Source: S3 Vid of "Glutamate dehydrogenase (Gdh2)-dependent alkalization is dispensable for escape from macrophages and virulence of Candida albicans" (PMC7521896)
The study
The authors ask what the mitochondrial enzyme glutamate dehydrogenase (Gdh2), which releases ammonia from glutamate, does in the fungus Candida albicans. They compare wild-type and gdh2-/- cells in culture, with mouse macrophages and in infected animals.

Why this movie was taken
It is the wild-type half of a pair; the other movie shows the gdh2-/- mutant. Wild-type C. albicans (strain SCADH1G4A) constitutively expresses GFP from the ADH1 promoter (green; it marks the fungal cells). The macrophages are unlabelled primary mouse bone marrow-derived macrophages, seen in the grey DIC image. Yeast were added at three per macrophage for about 30 min in HBSS, non-phagocytized fungal cells were washed away, and filming followed at 37°C. The paper is inconsistent on whether the filming medium was HBSS or CO2-independent medium. Single panel, one image every 2 min; the printed clock runs from 0 to 367 min. Scale bar 50 µm.

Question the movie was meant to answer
How do wild-type fungal cells and the macrophages behave over the hours after phagocytosis?

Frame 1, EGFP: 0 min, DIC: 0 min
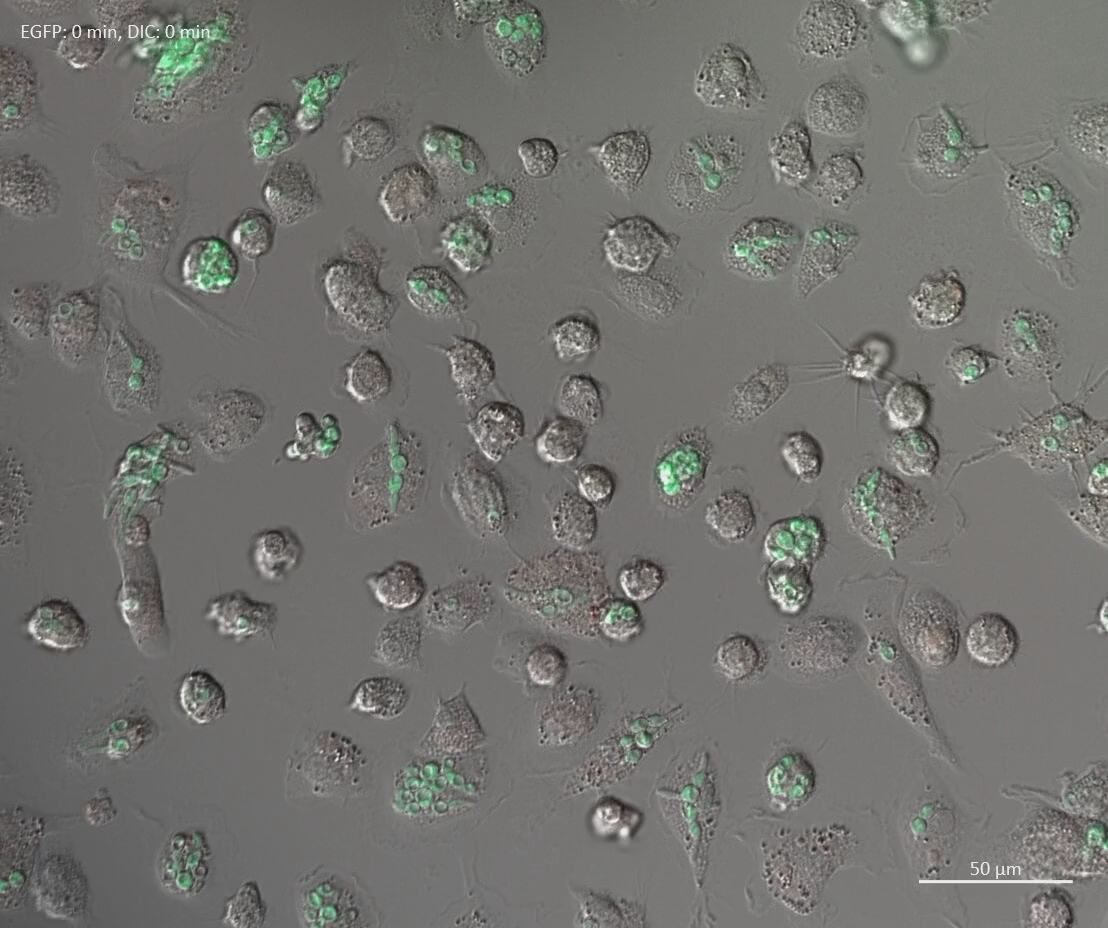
The system is a contest inside the phagosome. Macrophages engulf C. albicans yeast into membrane-bound compartments that normally acidify and attack them with hydrolases and oxidants. The fungus can answer by switching from budding yeast to hyphae, polarized filaments that stretch the phagosome and can breach the host cell. Phagosomes are thought to be poor in glucose, so the fungus probably burns amino acids there; Gdh2 then releases ammonia from glutamate, which might raise phagosomal pH and favour filamentation. Other work disputes that order: hyphae can start inside acidic phagosomes, and the pH rise may follow hyphal growth (PMC6134096). This wild-type half has Gdh2 intact, so it shows how far growth and host damage go, but only comparison with gdh2-/- can test the enzyme's part.

At the start, phagocytosis has largely happened and the burden is uneven: many macrophages hold no visible GFP-marked fungus, others one or two cells, and a few are packed with round yeast. One small yeast cluster bulges from a compact granular body, so those yeast are probably attached to a small or damaged host rather than lying free. Filamentation has already begun in some hosts, where yeast carry narrow germ tubes; one spread macrophage holds a pair with tubes pointing in opposite directions, and a few clumps already look filamentous. Most macrophages still look intact, either rounded or spread with granular cytoplasm and fine processes, so the contest is at an early stage.

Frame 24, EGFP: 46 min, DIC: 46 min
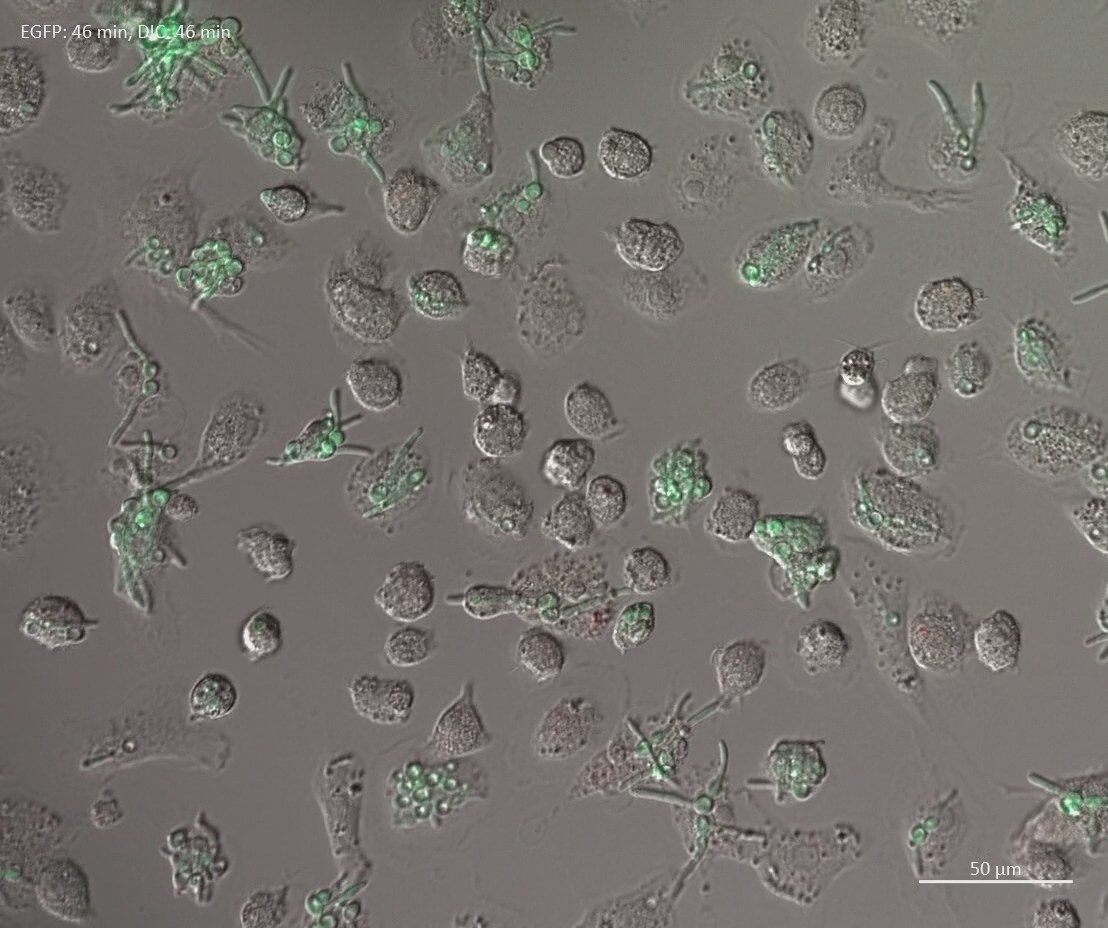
Hyphal growth is now outpacing containment in many infected macrophages. The fungi extend by adding membrane and wall at their tips. In one macrophage a pair of germ tubes pushed past the host's edge by about 16 min and now forms a V roughly 25 µm long, rising from a faint, flattened host. Elsewhere hyphae radiate well beyond their hosts, although a protruding tip may still be sheathed in stretched host membrane.

The outcome varies. Some spread macrophages still hold hyphae aligned or bent within their borders, while one heavily loaded host still contains mostly round yeast. Another packed macrophage kept its smooth, rounded shape until about 40 min, then lost its outline within one 2 min step, leaving a knot of yeast with a single short hyphal tip sticking out. It may have lysed, perhaps by pyroptosis, but no death marker confirms this.

A smooth membrane spread over the granular body that carries the small yeast cluster by about 16 min, while its yeast sent germ tubes out from the exposed side, so a small host only partly enclosed them. Many macrophages without visible fungi remain intact and mobile, arguing against general culture collapse.

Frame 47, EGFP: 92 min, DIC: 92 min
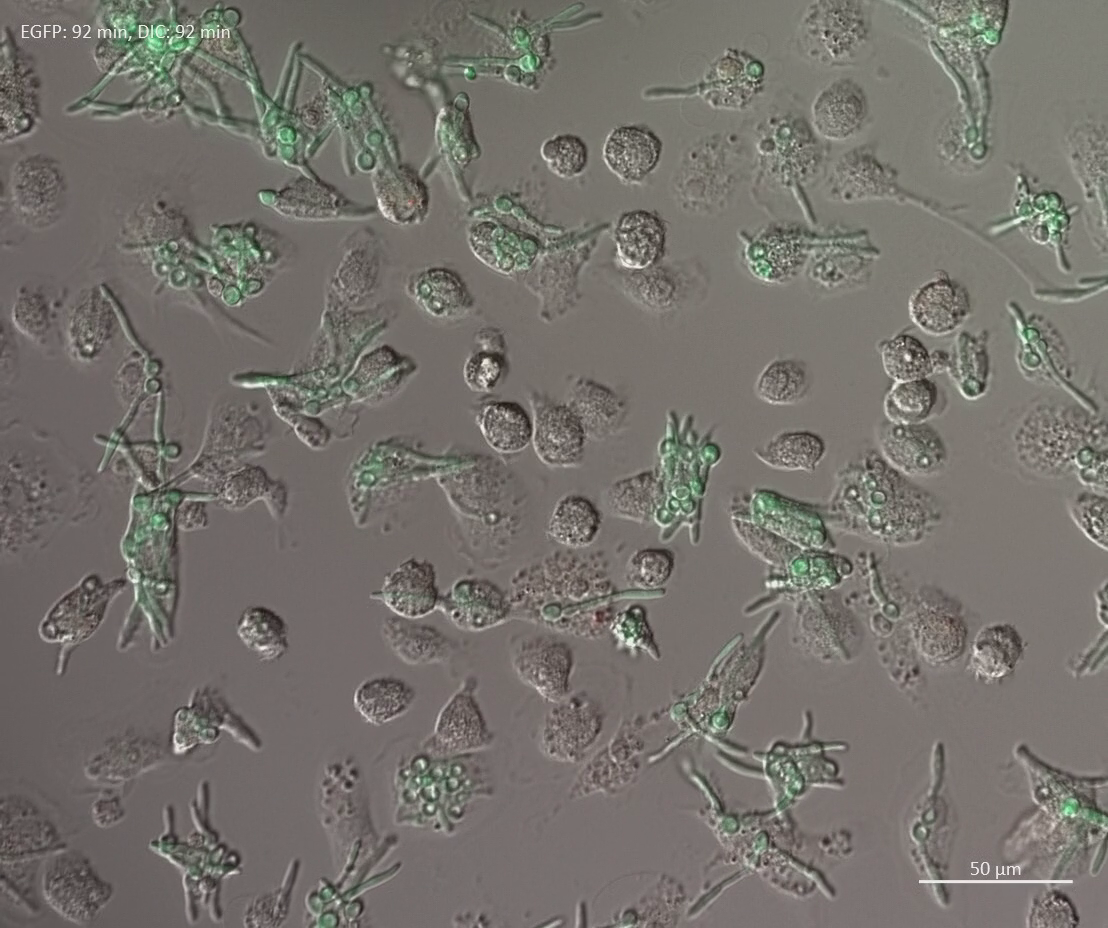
The fungi have moved from first breakout to sustained polarized growth, and many hyphae now project well past their hosts. In one packed host the hyphae extended from opposite ends, stretching the cluster from about 27 to 42 µm, so crowded fungi seem to align and push along one axis. Two packed hosts that had been in contact since 0 min came apart, yet most hyphae in one still lie within a smooth outline, perhaps stretched host membrane. The cluster whose host lost its outline at 42 min pushed a hypha from one end by about 66 min, while the other heavily loaded host still holds mostly round yeast.

Some hosts are probably failing. One yeast-laden macrophage turned refractile and shrank into a spiky body by about 78 min, and another flattened to a faint, vacuolated form with a hypha emerging, suggesting death without proving it.

Macrophages without visible fungi crawl onto the growing hyphae and spread against them, probably attempting to engulf them or clear debris, although chance contact is possible. One gripped a hypha of the small cluster and, between about 78 and 84 min, the whole cluster was dragged toward it, which fits strong actomyosin traction. Another met a hyphal tip at about 70 min and by 92 min had thinned to a film around the lengthening hypha. The earlier V of hyphae has drawn nearly parallel, its tips now at another infected macrophage that may be pulling them.

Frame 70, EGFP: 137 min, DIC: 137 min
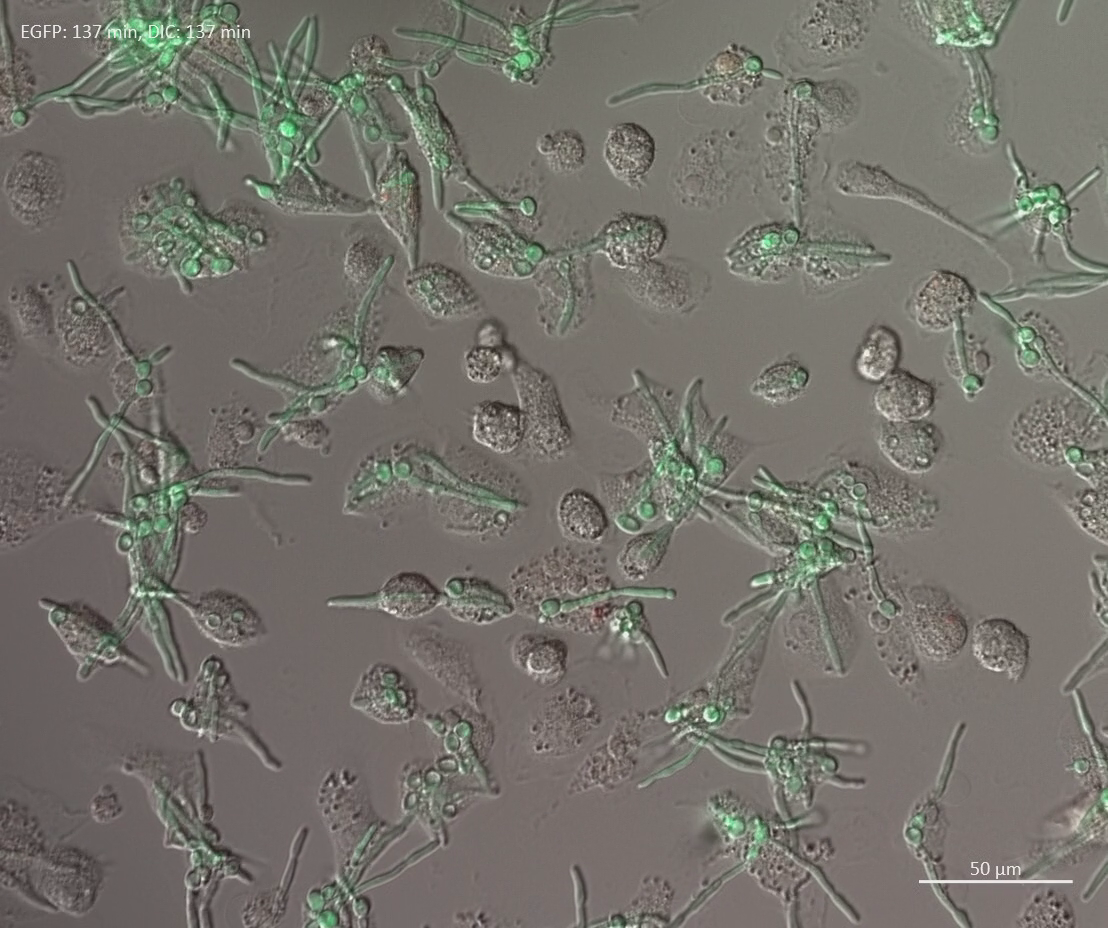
Hyphal elongation is now breaking the last containment in heavily loaded hosts. The bundle that still lay inside a smooth outline lost that boundary by about 98 min, and its hyphae now radiate among their neighbours, as expected if the outline was stretched host membrane that gave way. One lightly loaded macrophage's protruding hypha gained about 12 µm, roughly 15 µm per hour, so tip growth remains vigorous there. Growth is not uniform: another hypha gained only about 4 µm, thickened and ended in a small, rounded terminal cell.

Several hosts have thinned to granular films along the hyphae, probably having lysed. A spread macrophage with no obvious fungus inside, lying beside a bundle, also became a faint ghost by about 108 min, so damage may reach contacting neighbours, although a hidden fungus is possible.

Containment has not failed everywhere. The cluster whose host was lost at 42 min is now enclosed, together with its neighbours' fungi, in a broad, granular outline, and another macrophage still surrounds bent hyphae. A macrophage beside the cluster of mostly round yeast climbed onto it and took in about five yeast by about 110 min; a second macrophage then drew three of these away by 137 min, so yeast can pass from one macrophage to the next. Many rounded macrophages remain intact.

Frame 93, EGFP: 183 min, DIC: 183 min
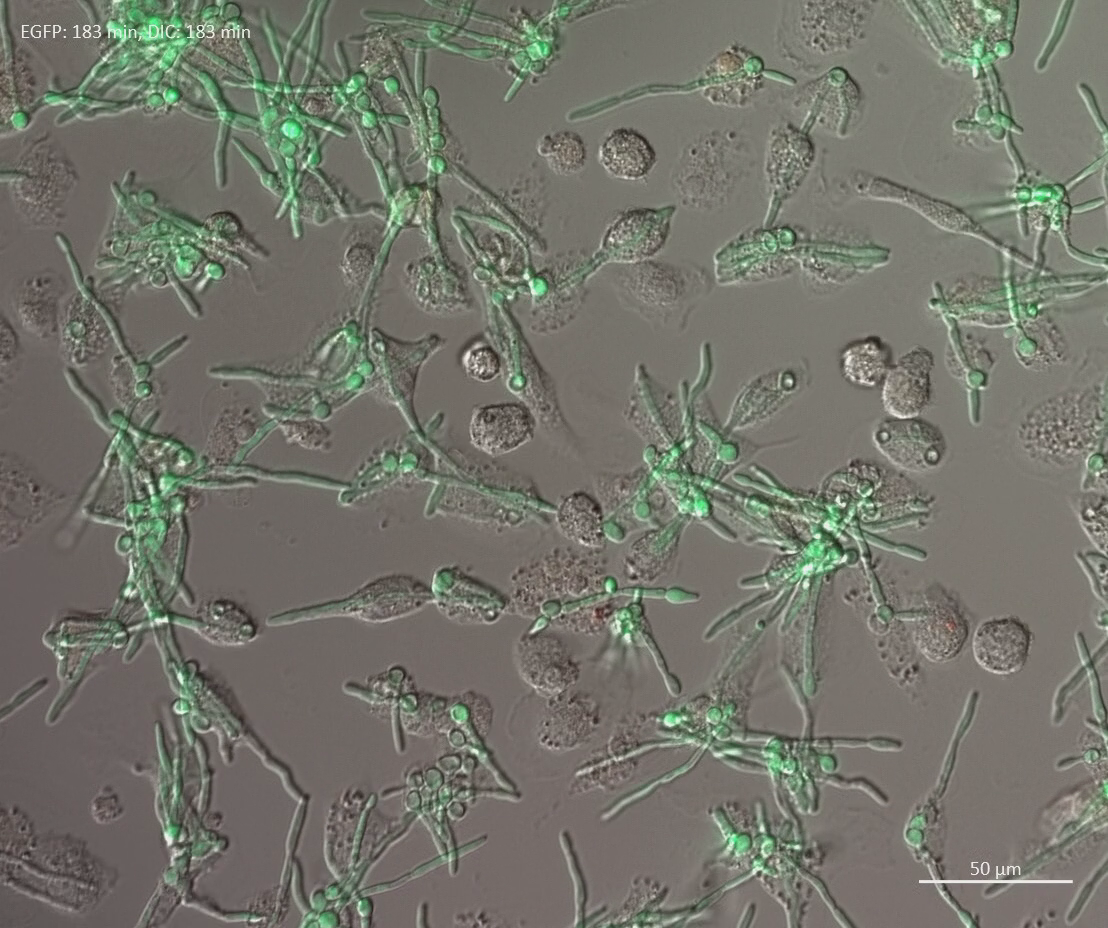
Tip growth is overcoming the remaining containment and linking separate infections into a hyphal network. The large cluster's granular outline turned ragged by about 159 min, and hyphae now protrude from it. The spread macrophage that held bent hyphae has faded to a granular film, one filament reaching a still-rounded neighbour. So the enclosure noted earlier only delayed escape.

One small, angular macrophage shows breakout directly. A stub emerged by about 145 min and lengthened into a hypha that now reaches the next infected host, while the macrophage was drawn to a point around its base but has not obviously collapsed. A hypha from the adjacent cluster met a yeast-laden macrophage by about 167 min. That macrophage rounded up at the junction, perhaps gripping or engulfing the tip.

Growth still looks steady, at roughly 15 µm per hour, so the fungi are probably not yet nutrient-limited. Several rounded macrophages without obvious fungi remain intact, keeping damage concentrated around infection.

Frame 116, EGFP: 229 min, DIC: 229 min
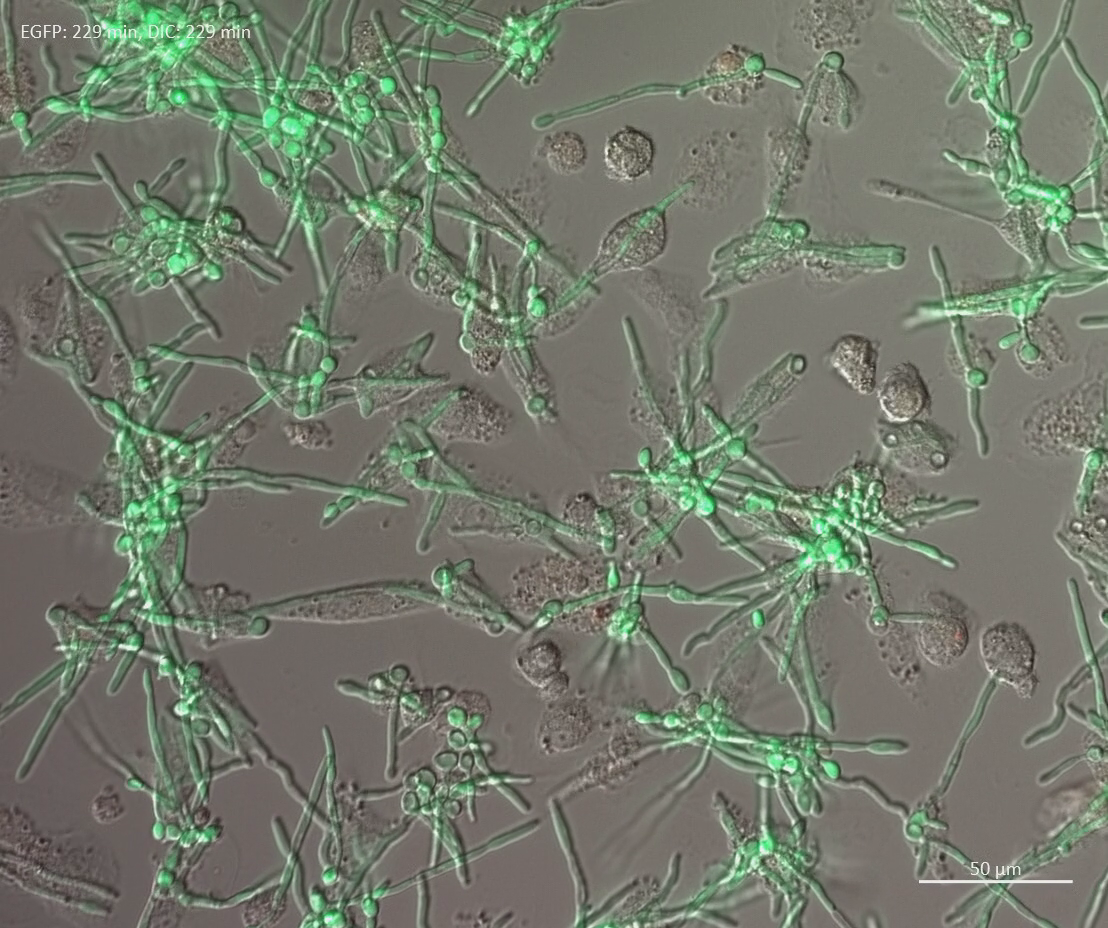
Hyphae now reach the remaining uninfected macrophages, both by growing and because macrophages approach them. Two rounded macrophages joined hyphae by about 207 min: one spread against a tip, while the other pressed into a bundle whose filaments then became more parallel, probably through host traction. Another was met by an advancing tip at about 217 min and put out lobes beside it. Fungal wall signals may attract them, but chance contact remains possible.

Penetration and host collapse remain separable. One spindle-shaped macrophage has stretched along a hypha that comes from the adjacent host, and a lemon-shaped one keeps its outline although a filament from a neighbouring infection runs through or across it and projects farther beyond. By contrast, the rounded macrophage that a filament had just reached held the tip within its outline by about 205 min and broke into a granular remnant by about 217 min, and an oval, yeast-laden one became a faint film, both probably lysed.

A free tip still advances at about 14 µm per hour, though its end has begun to swell. Additional small, round, GFP-bright cells in some clusters suggest budding or branching, although shifting focus could reveal existing ones. One macrophage still holds two round, dim bodies; faint GFP-marked filaments curve between them, so they may be mother cells of confined hyphae.

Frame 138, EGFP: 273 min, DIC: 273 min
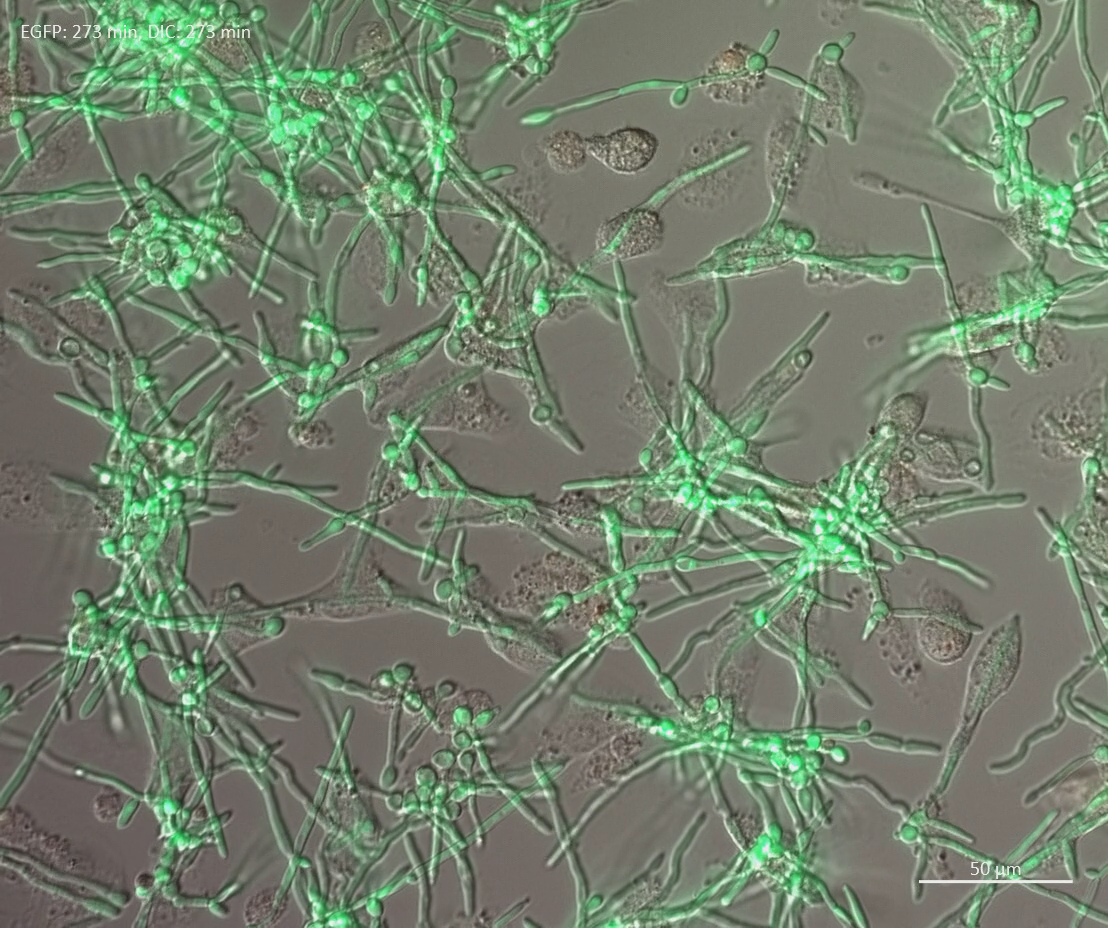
The fungi have begun filling the network by branching as well as lengthening, while the surviving macrophages are recruited onto hyphae. Short side filaments now line the dense bundles, and the lateral bud on one long, protruding hypha has enlarged to an oval, supporting the earlier suggestion of branching or budding. Most free tips gain about 15-20 µm per hour, so growth has not slowed overall; that long hypha is an exception, gaining only about 6 µm while its tip swelled to a teardrop.

Macrophages still respond actively. One rounded cell crawled to a nearby infection by about 251 min and now stretches along its filaments. Another, holding a hyphal tip, stayed round until about 263 min, then became a spindle drawn to a point over the advancing tip, so hyphal pushing as well as lengthwise engulfment could have stretched it. A third sent a stalk to the large yeast-rich cluster by about 259 min; part of the cluster was then drawn toward it, suggesting actomyosin traction.

The lemon-shaped macrophage rounded up while the hypha projecting beyond it lengthened markedly, so contact with a traversing hypha need not lyse a macrophage quickly. The macrophage with the two dim bodies is now touched by another hypha, and the thin filaments curled inside it have stayed within its border.

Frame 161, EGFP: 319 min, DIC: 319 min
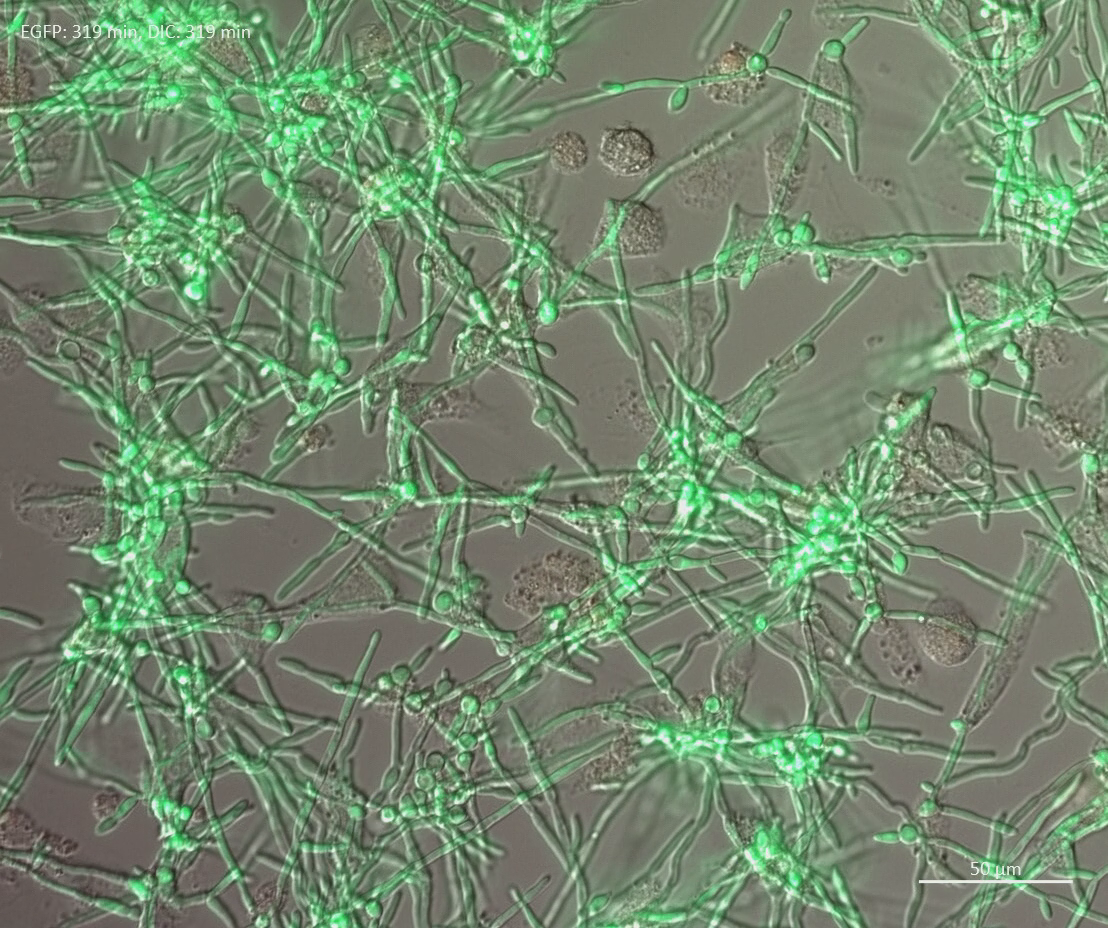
The fungi are now thickening a three-dimensional mat, and the macrophages recruited onto it still fail to stop tip growth. Hyphae have closed many of the gaps between clusters. Free tips gained roughly 18-28 µm per hour, so there is still no sign of nutrient limitation, and some filaments blurred as they tilted or grew out of the focal plane.

The macrophage that had begun elongating down a hypha stretched further by about 303 min, then thinned into a faint sleeve with filaments running past its far end. Lengthwise engulfment therefore probably failed. The rounded macrophage attached to a bundle's end lost its smooth cap between about 311 and 319 min, where GFP-marked filaments now project.

Another hypha has extended across a rounded macrophage and past its far side without visible collapse. It may pierce the cell or merely cross it. The former lemon-shaped host and two nearby round macrophages also stay compact, although an intact outline does not prove viability.

